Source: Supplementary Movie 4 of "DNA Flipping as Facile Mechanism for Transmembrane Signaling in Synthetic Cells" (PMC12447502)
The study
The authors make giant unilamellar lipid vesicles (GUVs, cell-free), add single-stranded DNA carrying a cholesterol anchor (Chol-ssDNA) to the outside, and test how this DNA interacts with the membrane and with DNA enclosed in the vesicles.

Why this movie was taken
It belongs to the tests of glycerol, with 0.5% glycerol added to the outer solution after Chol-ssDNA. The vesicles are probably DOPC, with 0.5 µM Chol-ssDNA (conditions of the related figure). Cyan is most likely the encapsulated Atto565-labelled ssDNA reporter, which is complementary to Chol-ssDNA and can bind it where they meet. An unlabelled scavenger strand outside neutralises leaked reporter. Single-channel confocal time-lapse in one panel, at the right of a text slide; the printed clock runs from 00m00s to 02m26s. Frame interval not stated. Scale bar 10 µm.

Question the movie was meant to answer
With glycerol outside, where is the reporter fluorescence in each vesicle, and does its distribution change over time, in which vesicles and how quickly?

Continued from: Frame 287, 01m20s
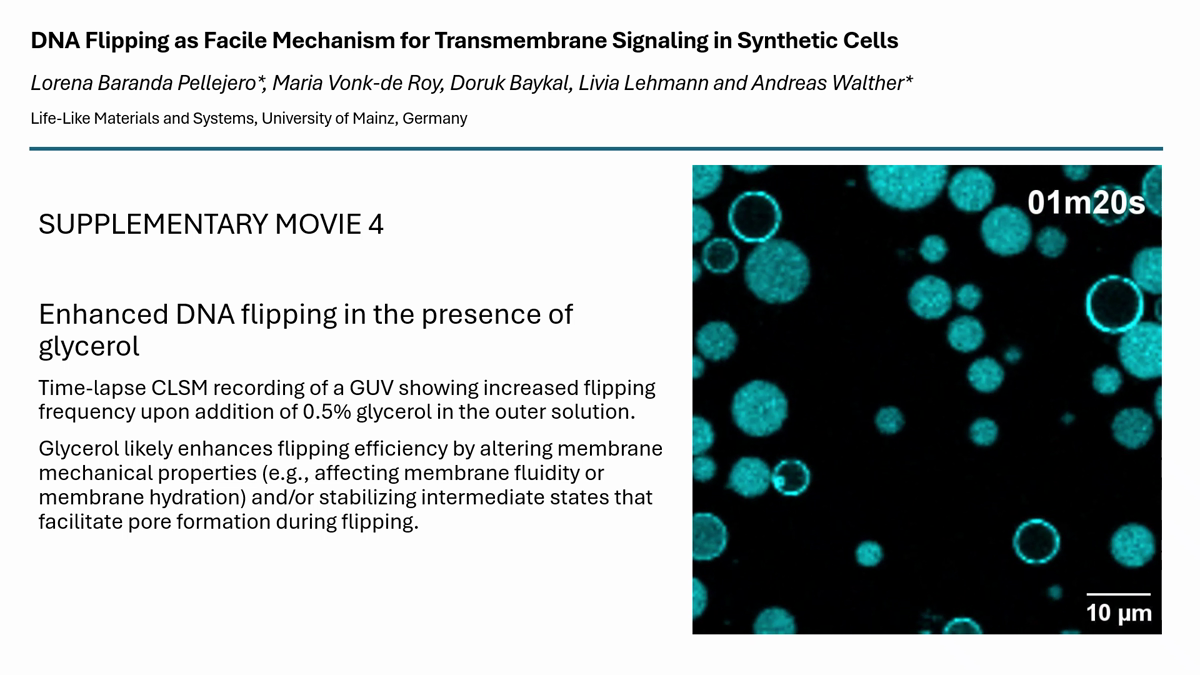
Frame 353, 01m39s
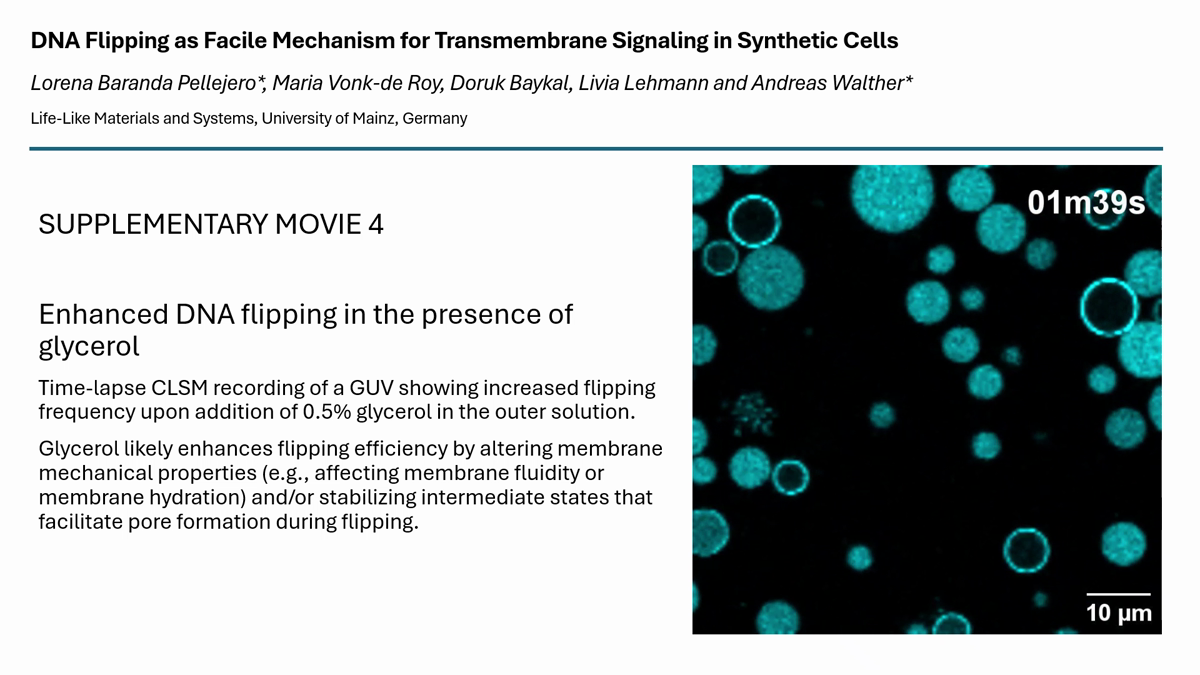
A filled vesicle about 9 µm across, on the left above the first switcher, bursts. It holds reporter evenly, without a rim, at 1m32s. At 1m33s only an open arc, about half its former outline, stands in a diffuse cloud of escaping reporter; by 1m34s the cloud has nearly gone and the arc has crumpled into a ragged cluster of speckles. A hole therefore opened across much of the bilayer and did not reseal. The arc is labelled where no rim existed before, so Chol-ssDNA on the torn membrane probably catches reporter as it pours past. Neighbours in the cloud gain no rims, which supports the scavenger limiting capture on outer leaflets and makes leaked reporter a poor explanation for the switchers. In electroporated vesicles, neutral bilayers reseal while negatively charged ones often collapse into tubes (PMC8188222); charge from bound DNA could act similarly here, but ordinary bursting is equally possible.

This failure sets the switchers apart: they keep a round, continuous membrane and intact size, consistent with resealing. No new vesicle switches here, and the slow one at the lower left edge keeps about 60% of its lumen signal, suggesting its strand supply has stalled. The first switcher's mobile patch comes and goes, out of view at the end.

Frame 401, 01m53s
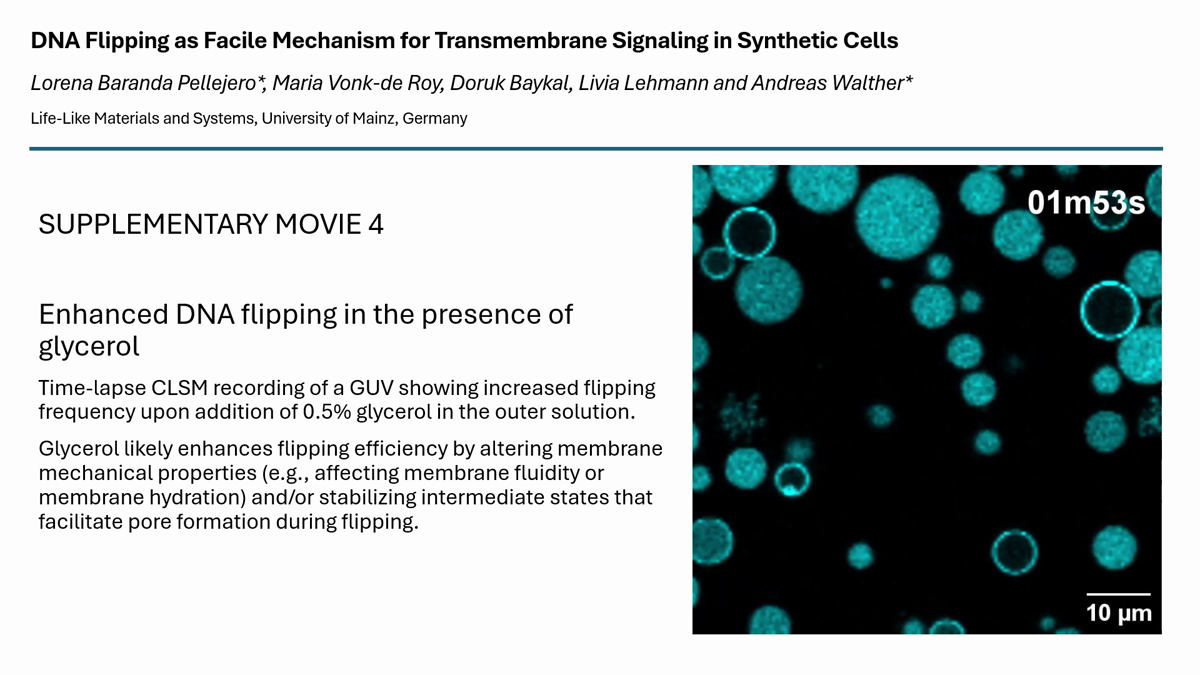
A second vesicle, cut by the right edge, bursts at about 1m44s. Its evenly filled profile is replaced within one exposure by faint haze and dim speckles, and a ragged cluster like the remnant on the left then drifts into view. This is rupture without resealing rather than DNA crossing, because no round, labelled membrane remains. It comes about eleven seconds after the first burst, but tens of micrometres away, so one need not have caused the other. Glycerol and Chol-ssDNA may weaken these bilayers, but so few events cannot show that.

The first remnant stays clustered and rearranges. Free submicrometre fragments should scatter over several micrometres in this time, so its pieces are probably tethered to each other by membrane or DNA. The cluster also shifts slightly differently from its neighbours, so it is probably not stuck to the glass.

No filled vesicle visibly switches, including those beside either burst. Earlier switchers keep their reporter at the membrane, and the slow one at the lower left edge stays partly filled, still consistent with a stalled strand supply. The first switcher's patch moves around its inner membrane and is bright again at the end.

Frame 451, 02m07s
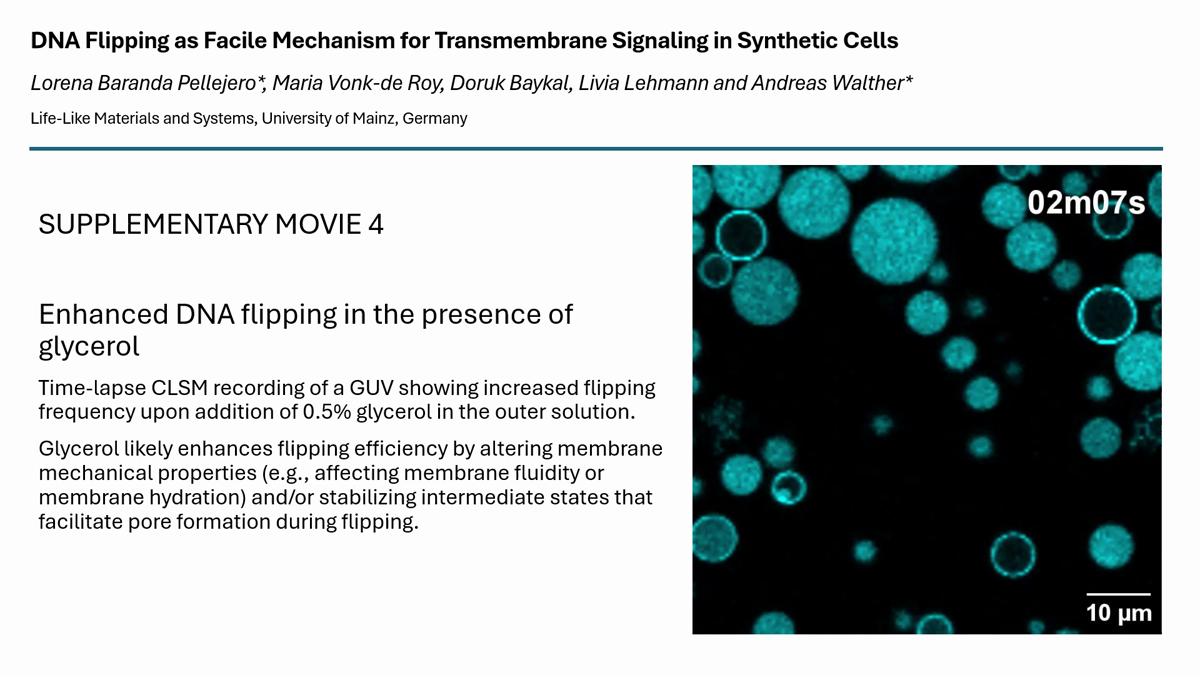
No filled vesicle in view switches or bursts in these fourteen seconds, so crossing by Chol-ssDNA remains sporadic rather than accelerating steadily. Two minutes in, most lumens still hold evenly spread reporter. One more rim-labelled vesicle drifts in at the top edge, but its switch happened out of view and cannot be timed. The slow vesicle at the lower left edge keeps a slight rim and is no emptier, so its capture still looks stalled, probably because too few strands reached its inner leaflet.

The ruptured vesicle at the right edge comes further into view as a ragged, partly connected network of labelled strands. This strengthens the idea that its fragments are joined, probably by membrane or DNA.

In the first switcher, the patch looks like a small rounded body within the lumen at 1m57s before returning to the membrane, favouring an internal vesicle or bud over a flat cluster. The filled neighbour beside it drifts into focus and keeps its reporter, so proximity still transmits nothing visible.

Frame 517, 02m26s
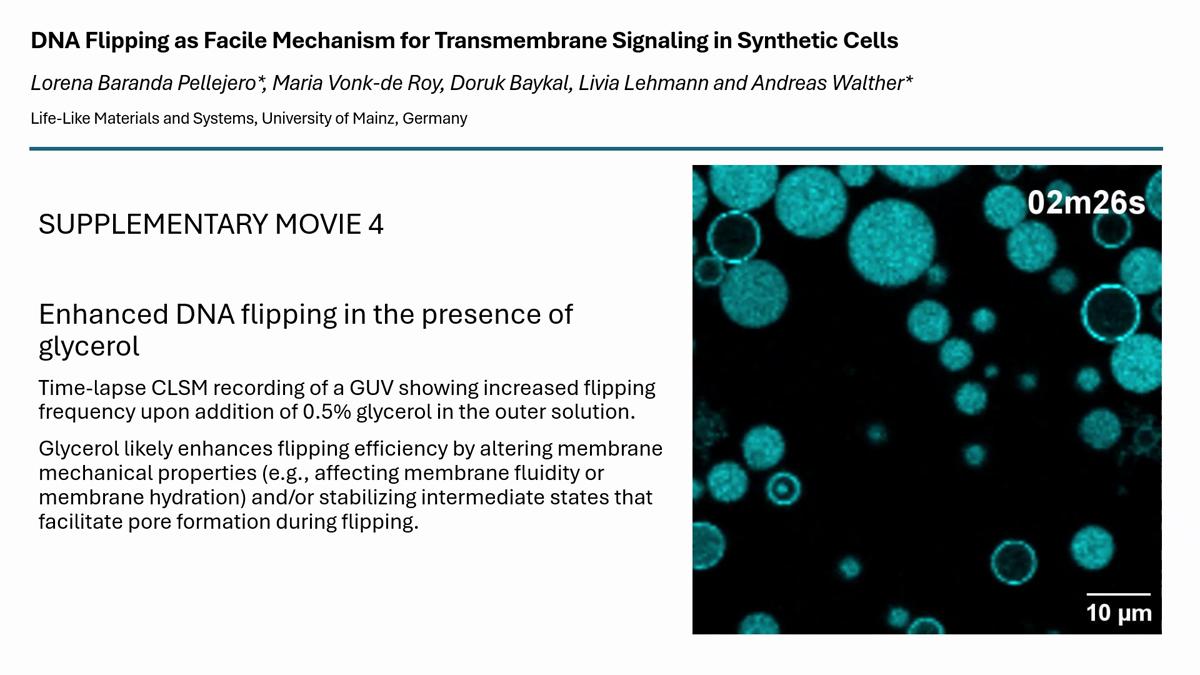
No vesicle switches or bursts in these last nineteen seconds. None has visibly switched since about 1m20s, which weakens my suggestion that accumulating strands or glycerol effects make crossing steadily more frequent; the earlier cluster may have been chance. Most lumens still hold reporter evenly, while switched vesicles keep most of theirs at their membranes. Their rims are dimmer than just after switching, by about a third in the lower-right vesicle, but the lumens have not refilled. The focal plane leaving their equators and some bleaching probably explain most of this, although slow loss of reporter is not excluded. The slow vesicle at the lower left edge remains partly filled.

In the first switcher, the mobile body moves between the membrane and the lumen's centre, where it ends with a dark gap all around. The vesicle's outline has also narrowed, from about 5.1 to 4.3 µm, so the section now cuts it nearer one pole. The body may therefore be resting on membrane just above or below the section, and a bud or tethered vesicle is as likely as a free one. It may carry captured reporter on its surface, or still enclose reporter that Chol-ssDNA never reached.

Overall, redistribution occurs in only a minority of vesicles, within about 2–3 seconds or over more than ten. Without a glycerol-free control here, this movie cannot itself show that glycerol increases the frequency.

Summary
Each vesicle's bilayer keeps reporter ssDNA inside and complementary Chol-ssDNA outside until strands cross. Strands reaching the inner leaflet probably capture reporter by base pairing, moving fluorescence from lumen to membrane.

At 0 s most vesicles were evenly filled, and two were already rim-labelled. At 28–29 s a reporter cloud entered from the bottom edge, probably from a burst out of view. A vesicle there began a partial switch at about 36 s, and a lower-right vesicle switched at 45–48 s. A small upper-left vesicle switched gradually from about 49 s, and one at the lower left edge began at about 50 s but stalled partly filled. Two large vesicles switched quickly, at the right (1m13s–1m17s) and upper left (1m15s–1m18s). Most others kept their lumens filled to 2m26s.

Preserved size and round membranes fit brief openings that reseal, although no opening was seen in a switcher. Two filled vesicles burst without resealing, at 1m33s and, at the right edge, about 1m44s, leaving ragged remnants.

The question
Reporter is in the lumen of most vesicles throughout and at the membrane in a minority, about a quarter of those in view at the end. Its distribution changes in individual vesicles at different times: within about 2–3 seconds in three, over more than ten in one, and only partly at the bottom and lower left edges. Filled vesicles touching switchers stay unchanged.

The movie answers where, which and how quickly clearly for vesicles in view, at about 0.86 seconds per exposure and limited by drift. Compare 00m22s with 00m49s and 01m20s; 02m26s shows that rims persist, though dimmer. It answers the mechanism only partly. Leaflet and pores are unresolved, but neighbours bathed in a burst's cloud gain no immediate rim, so leaked reporter binding outside is a poor explanation. Fluorescence in the section falls to about 55–60% in two fast switchers; moving all reporter to the membrane should leave roughly two-thirds, so most was probably retained, if brightness is displayed linearly. Without a glycerol-free control glycerol's effect is not shown.

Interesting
First, the right-hand vesicle is labelled from one side, half its membrane at 1m14s and all of it by 1m15s. This suggests one local opening from which strands spread. Another movie of this study shows the same start in a vesicle about three times wider, which took about nine times longer; diffusion could explain that, but conditions differed. Cholesterol-tagged DNA structures are known to form lipid-lined pores joining the leaflets (PMC6013447). I am confident of the one-sided start, not of its cause. Labelled Chol-ssDNA and an inert dye outside, imaged faster, would show whether openings admit solutes, and why other vesicles switch slowly or stall.

Second, bursts and switching may be linked. The bottom-edge vesicle began about seven seconds after the presumed burst beside it, and another movie of this study shows a similar sequence, yet the bursts at 1m33s and 1m44s switched no visible neighbour. Bursting chosen vesicles with a laser would test this. The remnants stay clustered, one as a connected network; a lipid dye, then DNase or detergent, would show whether membrane or DNA joins them.

Third, the first switcher contains a mobile bright body, near the lumen's centre at 02m26s. It is probably an internal vesicle or inward bud, either coated with captured reporter or still enclosing free reporter. I am sure that it moves, but the section then lay off the vesicle's equator, so it may still touch membrane. Three-dimensional imaging with a lipid dye, and bleaching the outer membrane, would test for a tether.

